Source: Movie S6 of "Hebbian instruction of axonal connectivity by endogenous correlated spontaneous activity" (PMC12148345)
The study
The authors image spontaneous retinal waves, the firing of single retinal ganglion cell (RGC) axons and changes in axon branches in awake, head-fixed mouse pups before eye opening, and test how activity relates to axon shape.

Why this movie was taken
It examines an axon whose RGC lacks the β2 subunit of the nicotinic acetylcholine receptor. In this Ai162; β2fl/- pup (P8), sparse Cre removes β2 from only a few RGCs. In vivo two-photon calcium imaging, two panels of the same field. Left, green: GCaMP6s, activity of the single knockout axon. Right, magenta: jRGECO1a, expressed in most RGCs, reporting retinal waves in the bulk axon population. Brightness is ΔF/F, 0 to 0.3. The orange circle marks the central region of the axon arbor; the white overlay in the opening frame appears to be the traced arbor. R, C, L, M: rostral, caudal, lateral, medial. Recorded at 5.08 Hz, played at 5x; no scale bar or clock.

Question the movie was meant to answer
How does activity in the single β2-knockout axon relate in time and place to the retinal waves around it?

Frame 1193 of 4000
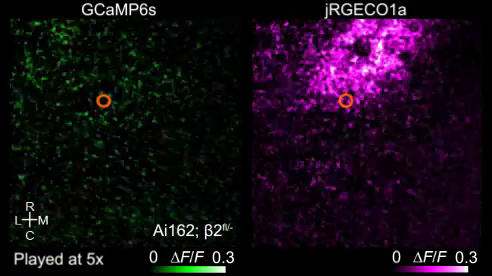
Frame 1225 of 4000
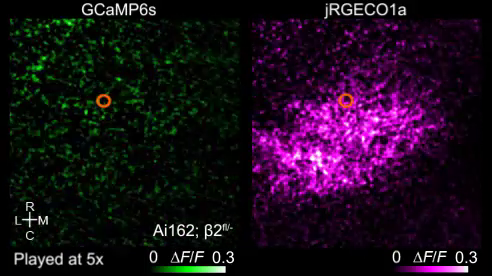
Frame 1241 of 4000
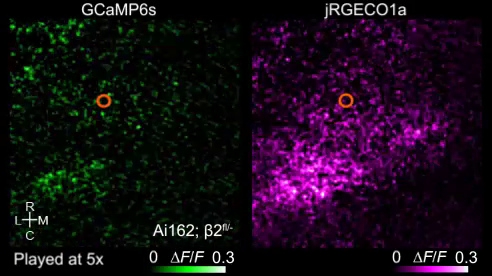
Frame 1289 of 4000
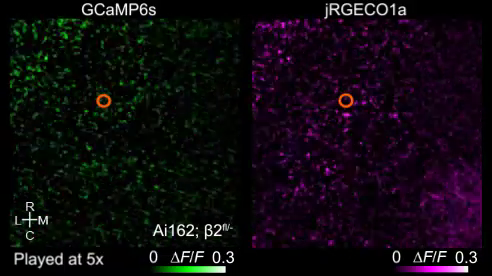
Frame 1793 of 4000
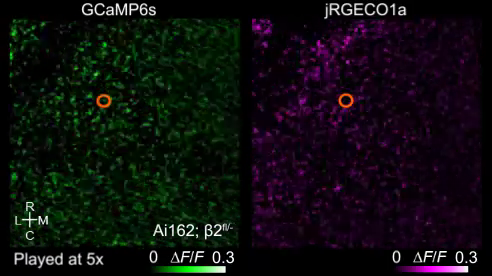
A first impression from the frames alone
Two waves on nearly the same route give opposite outcomes in the same axon. In the frames, the waves of 1193-1241 and 1985-2033 both start as dense jRGECO1a activity rostral of the core, and both advance caudally through it. GCaMP6s fills the arbor only in the second. Route and onset site are almost matched, so neither explains the failure. One visible difference is breadth: the second wave reaches the medial edge rostrally (1985) and covers a wider medial area around the core (2009), whereas the first narrows into a caudolateral band (1225-1241). My inference is that a cell without β2 may need input pooled over a wide area or a longer time, such as glutamate spillover, gap junctions or other nicotinic receptors. The wave of 3393-3433 was strong at the core for about 5 s without a clear response, so dwell time alone is not enough. Four waves cannot separate breadth, direction and chance.

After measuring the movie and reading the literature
Receptor-lacking axon fires in one wave, not another
One retinal axon whose cell should lack a key acetylcholine receptor subunit fired in only 1 of the 4 waves that crossed it, staying silent in a wave very like the one it answered; the paper already shows this pair, and four waves are too few to say why.

Retinal waves reach the neonatal colliculus as moving patches of activity in many ganglion cell axons. This movie follows one axon whose cell should lack the β2 acetylcholine receptor subunit. The cause of what it shows cannot be tested here: there is no drug, no proof of deletion in this cell, and only four waves. The one proposed cause that could be tested, medial breadth, failed.

The first reader saw two waves take nearly the same route, with the axon firing only in the second. That is correct. Of 4 waves crossing the arbor core, near frames 743, 1205, 2003 and 3417, the axon answered 1: z = 42.5 at 2003, 1.5 to 2.4 at the others. A response about 5% as large at 1205 cannot be excluded. The two waves match in core amplitude (0.150 and 0.146 ΔF/F), footprint (0.368 and 0.361), peak area (0.171 each) and dwell (2.63 and 2.66 s). Registration and noise argue against a focus change at 1205, less securely at 3417.

In three other movies 11 of 11 strong core-crossing waves evoked a response. These are not the paper's matched controls: one is under MK-801 and one shows postsynaptic waves. A normal axon also missed one weak wave.

Wave 743 was medially wider at core arrival (0.147 against 0.030) and failed. Wave 3415 was larger overall and failed. The reader did see a real early rostromedial strip in 2003 (0.031 against 0.003), but its wide medial spread followed the start of firing.

One difference survives. Wave 2003 was slower than 1205 and delivered 1.1 to 1.2 times more summed activity around the core. With one success in four, some measure would rank it first by chance, and pre-arrival drive changes rank with the criterion.

The paper already presents this pair: Fig. 2A and its legend show both waves and outcomes, and Fig. 2B the trace. Fig. 2C gives mean synchrony 0.14 in 7 knockout axons, from zero to about 0.7, against 0.91 in 4 controls. Residual waves without β2 are known in whole-animal knockouts and attributed to gap junctions (PMC9988258).

The likeliest reading, for this axon, is occasional residual participation by a weakened cell. Incomplete deletion, gap junctions and glutamate are inferred possibilities. Only the question of which wave property predicts the rare successes is left; the paper's longer recordings could ask it, this movie cannot.

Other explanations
Greater summed drive from a slower, more coherent front (about 0.1). For: 2003 is highest of 4 in whole-wave drive at 40-110 px, 1.1-1.2 times wave 1205. Against: 1 success in 4 waves is uniquely highest on a given metric one time in four by chance, and many metrics were tried; pre-arrival drive loses the ranking to 3415 when arrival is set at a fixed level (0.075 v 0.099 at 60 px).

Incomplete deletion or lingering β2 protein (about 0.3 as contributor, inference). For: one axon in Fig. 2C is near 0.7. Against: no direct evidence; no per-cell check found in the passages read. Explains residual firing, not which wave succeeds.

Residual gap-junction or glutamate input (about 0.4 as contributor, inference). For: residual activity in whole β2 knockouts is blocked by a gap-junction blocker (statement in its discussion). Against: not tested in this axon.

Focus loss or drift: under 0.05 at 1205 (1-px registration, noise signature kept). For wave 3417 about 0.1: arbor/ring mean dips. That would not change the 1205-2003 contrast.

Longer rest before success (under 0.05): 79 s before 2003, but about 139 s before 3417, which failed.

Dwell (under 0.05 as sole cause): half-height dwell 2.56-2.84 s for all 4. Against this dismissal: at a fixed 0.07 level, 743 and 3415 are shorter (1.43, 1.85 s), but 1205 and 2003 still match (2.81, 2.74 s).

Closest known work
Nearest: PMC12148345 (source paper; opened by passages and figures). Same axon, same two waves, same opposite outcomes. Left as new: only the untested question of which wave property predicts success.

PMC9988258 (opened): β2 knockout retinas keep residual waves; its discussion says these are blocked by MFA, resist nicotinic antagonists, and are infrequent and weakly depolarizing in vivo. Same: β2-independent firing exists. Differs: whole-animal knockout, mainly embryonic retina, no single knockout cell among normal neighbours.

PMC4960261 (opened by passages): reviews conflicting β2 knockout wave descriptions; no single-cell deletion in those passages. PMC4861735 (opened by passages): glutamatergic waves review; cites Firl 2013 on extrasynaptic glutamate and participation, which could not be opened (PMC3628007). The id tried for Burbridge 2014 (PMC4258148) could not be opened either. PMC4256014 (not opened; abstract only): wave model with refractory cells.

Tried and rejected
Medial breadth: rejected (743 wider and failed; 2003's wide medial spread came after firing began). Total area: rejected, 3415 larger. Core amplitude: rejected, 0.150 v 0.146. Dwell and rest: rejected. Hidden full-size response at 1205: rejected; a 4-5% response is not. Lateral drift: no sign. Pre-arrival drive: ranking depends on the criterion. Circular axon mask in S5: corrected by holding each event out, result unchanged. Lower wave threshold in the comparison movies: revealed one missed weak wave in S2 and several weak S5 postsynaptic events without axon events above z = 5. Literature search for another study of single-cell β2 deletion in RGCs during waves: none found.

